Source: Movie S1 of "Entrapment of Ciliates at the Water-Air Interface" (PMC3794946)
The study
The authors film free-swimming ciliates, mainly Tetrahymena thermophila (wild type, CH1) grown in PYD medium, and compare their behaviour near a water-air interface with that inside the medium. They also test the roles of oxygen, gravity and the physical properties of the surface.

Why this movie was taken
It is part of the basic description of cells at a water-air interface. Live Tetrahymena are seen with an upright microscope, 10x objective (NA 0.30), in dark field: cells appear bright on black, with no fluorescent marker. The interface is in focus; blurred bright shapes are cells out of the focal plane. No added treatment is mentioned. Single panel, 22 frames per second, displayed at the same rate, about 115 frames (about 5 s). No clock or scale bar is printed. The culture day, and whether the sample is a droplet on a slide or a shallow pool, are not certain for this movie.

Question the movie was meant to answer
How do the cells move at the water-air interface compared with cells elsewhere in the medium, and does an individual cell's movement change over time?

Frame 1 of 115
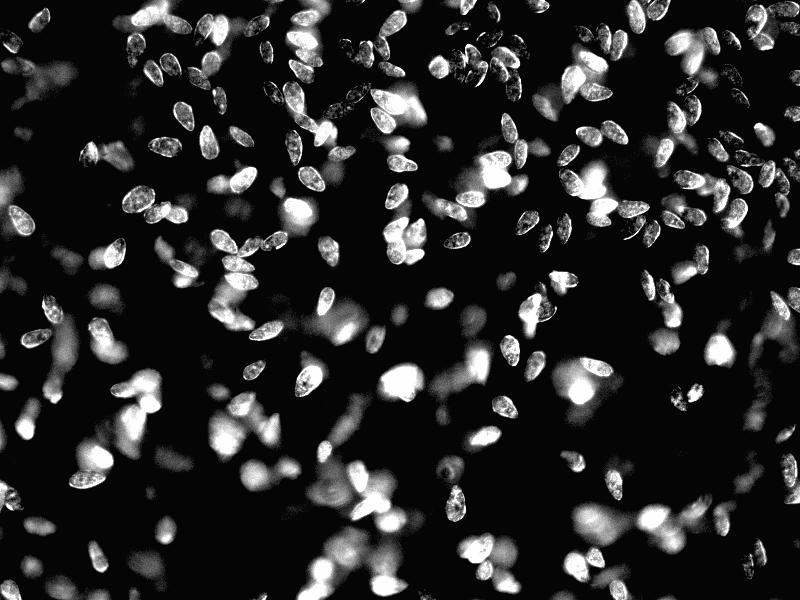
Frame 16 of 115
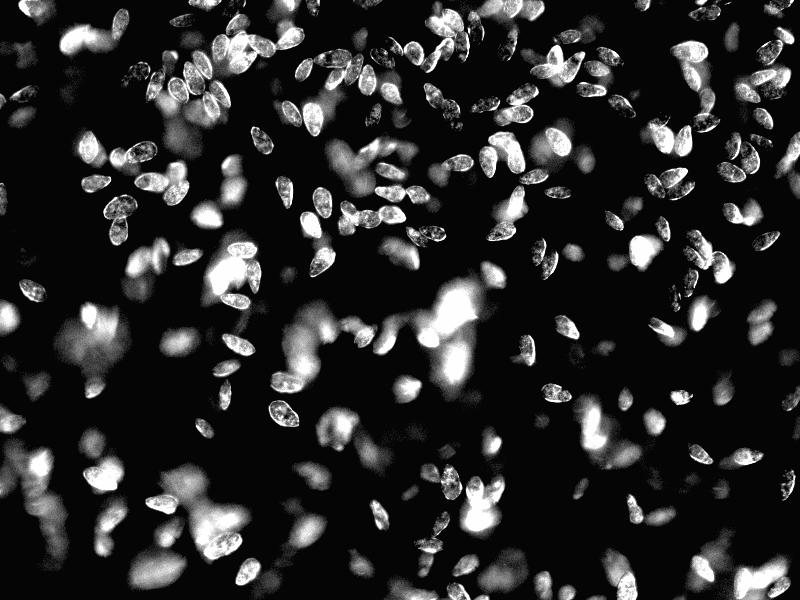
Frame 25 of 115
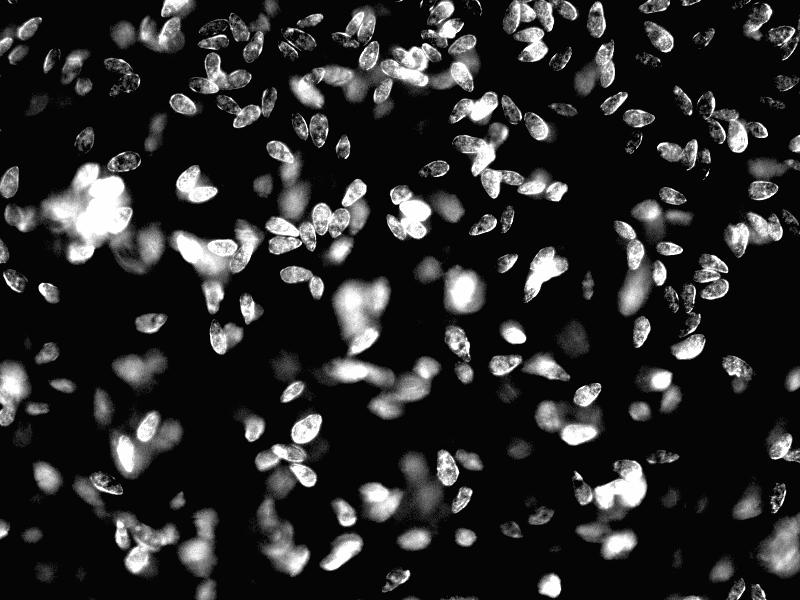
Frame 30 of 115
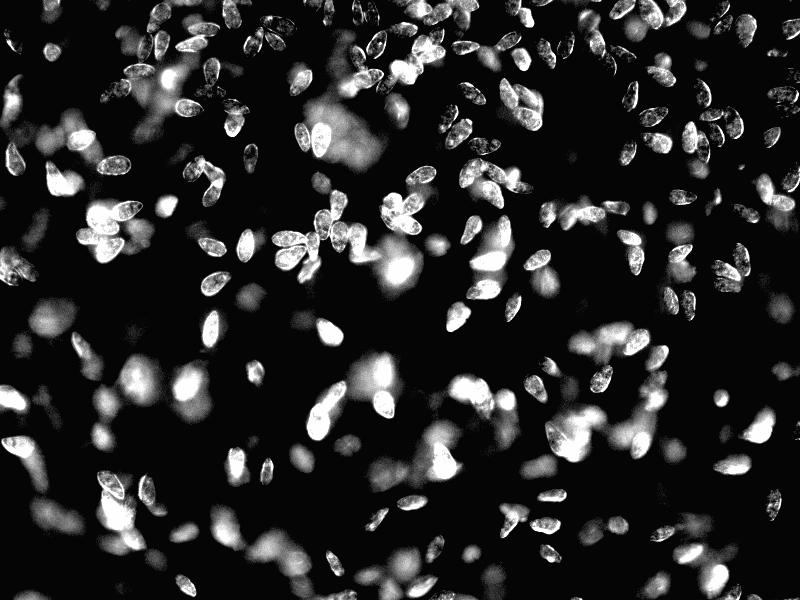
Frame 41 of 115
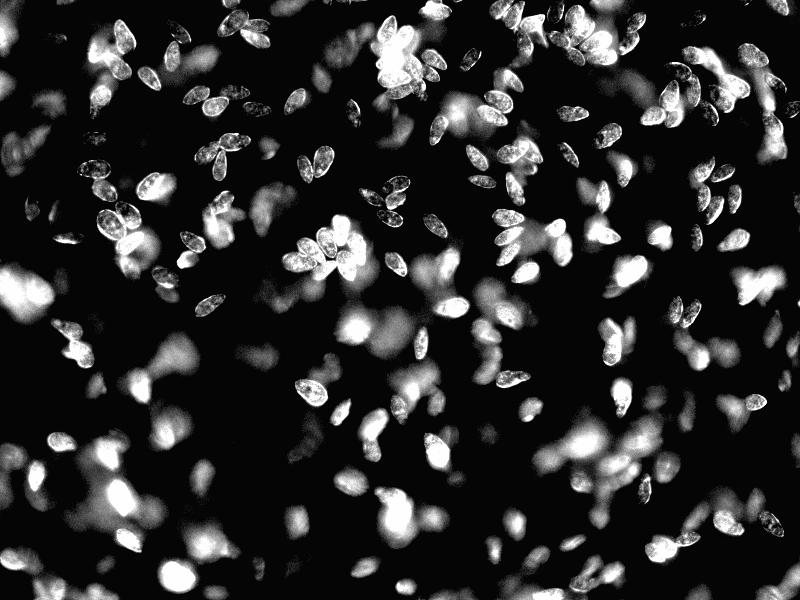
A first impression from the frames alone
An internal landmark stays visible while the cell turns, suggesting that rolling is suppressed. Seen: this Tetrahymena shows a dark, low-scatter spot among its granules in many frames where it is unobscured (for example 1, 7, 10, 14, 33, 36, 41 and 43), while its long axis swings through most of a turn. Established: a free-swimming cell normally rolls about its long axis, which should carry a one-sided landmark repeatedly out of view. Inference: the cell keeps one face toward the air and yaws without rolling. That would be more direct evidence for loss of rolling than the path shape the notes rely on. The spot could be a vacuole or a nuclear region; its identity is unknown. A spot near the cell centre would stay visible even during rolling, so its offset from the axis has to be measured.

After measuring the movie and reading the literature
Surface-trapped Tetrahymena steer without rolling over
A Tetrahymena cell trapped under the water surface keeps the same face toward the camera for about three seconds while it turns through more than a full circle, and most other slow surface cells measured in the movie also show no sign of rolling over, but what stops the rolling was not tested.

Free-swimming Tetrahymena roll as they follow a helix. Does a cell at the water surface still do so? Two limits come first. The solid-surface movie could not be tracked reliably, so nothing here shows that the air interface is the cause. And the spot the first reader relied on lies within about half a pixel of the midline of a cell 21 pixels wide. By that reader's own criterion it proves nothing, since an axial feature stays visible in a rolling cell.

The spot itself is real, frame after frame. I aligned the cell by its bright rim alone and followed it to about frame 72. Its axis turned 285 degrees by frame 43 and 478 degrees by frame 64. The rest of the cell answers the question. The granule pattern stayed correlated at 0.80-0.86 for sampled lags of 16-61 frames, and patches on both sides of the midline moved by at most half a pixel across frames 9-67. With the published pitch and an assumed 50-micrometre body, the cell should have rolled about 2.3 times by frame 64. Rolling merely slowed in proportion to speed does not fit.

Other slow tracks agree. Across an expected half roll, 29 of 29 matched themselves better than their mirror image and 24 of 29 exceeded 0.7; with a stricter focus filter, 26 of 27 and 21 of 27. Some tracks are the same cell. In Movie S4, also at the interface, 11 of 13 cells stayed closer to themselves than to their mirror image and 2 did not, but these cells hardly moved.

The comparison with fast cells was weak at first (seven tracks, p = 0.065). A larger search found 35 fast in-focus tracks. They kept their pattern less well than 27 slow ones, 0.71 against 0.80 (p = 0.0003), over typically 3 frames. The groups overlap, 18 of 35 fast tracks still exceed 0.7, and blur or defocus could account for part of the difference. A short-lag speed correlation was null.

So the absence of rolling is well supported for the focal cell and fairly well for most slow in-focus cells in this movie. The mechanism, the identity of the spot and which face is up are untested. The paper's text and Figs 1-5 report entrapment and slowing but not rolling. Ciliates that swim helically in bulk and slide on glass are known, and the main sliding paper could not be opened. I judge this a new case of a known kind.

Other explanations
1. The spot is central, so it stays visible during rolling. True of its projection (-0.5 px), but off-axis patches also stay put. As an account of the whole cell: 0.05.
2. Rolling slowed in proportion to speed (fixed pitch). Predicts about 2.3 turns by frame 64; no change of face seen. 0.03 for the focal cell. Not well tested in S4.
3. Small rocking or partial roll. Not excluded: long-lag correlations are 0.80-0.86 and shifts are quantised at 0.5 px. Compatible with no net rolling. 
4. Alias of one roll per frame: would need 22 Hz, against about 3.8 Hz in a published example (24 rad/s). Negligible.
5. Alignment on the pattern creates the stability. Excluded for the focal cell (rim-only fit). The population measure allowed re-registration on texture, so mirror and different-cell baselines were computed the same way.
6. Fast cells lose pattern through blur, defocus or tracking jitter rather than rolling. Not excluded (about 0.4 that it explains much of the group difference). Visible side-to-side changes in some fast tracks argue that some do roll.
7. Non-rolling is not specific to slow trapped cells. Open: fast track 11 keeps its pattern (0.88 at lag 8), but its mirror value is as high (0.81; 0.95 against 0.97), so it is uninformative.

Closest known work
Nearest opened: PMC6284593 (passages): Paramecium swims helically in bulk and slides on glass, compared with T. pyriformis sliding. Same kind of bulk-to-surface change; differs in solid wall and species, and I saw no landmark measure of rolling in the passages read.
PMC8531007 (passages): free T. thermophila roll right-handedly on a 129 um helix; some swim straight or move randomly after hitting the cover glass. Baseline only; no air interface.
PMC8622496 (passages): T. pyriformis accumulates at air and solid interfaces, with contact suppressing ciliary beating; population level.
PMC3794946 (source, read): same movie; entrapment and slowing, not rolling.
PMC8387022 and PMC4354980 (abstract openings only): sperm; the latter states that non-rolling sperm follow circular paths.
PMC5879680 (Ohmura 2018, sliding mechanism): could not be opened, so it may already describe absent rolling at a solid wall.
Left as new: a measured absence of rolling in individual T. thermophila at a water-air interface.

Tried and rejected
- Threshold segmentation with nearest-neighbour linking: 1 usable track; replaced by rim-template tracking (51 tracks).
- Speed against texture loss over short lags: null (rho 0.04 at lag 3, 0.11 at lag 6), with few fast pairs left after filtering.
- First fast-cell control: seven hand-chosen windows, p = 0.065; replaced by 35 automatically found fast tracks. Both are reported.
- First S4 tracking kept one cell; repeated from hand-picked seeds. My first draft said 13 of 13 repeated; the correct count is 11 of 13.
- S3: six short tracks, median 0.65 at lag 3 against mirror 0.59, with visible failures; untestable.

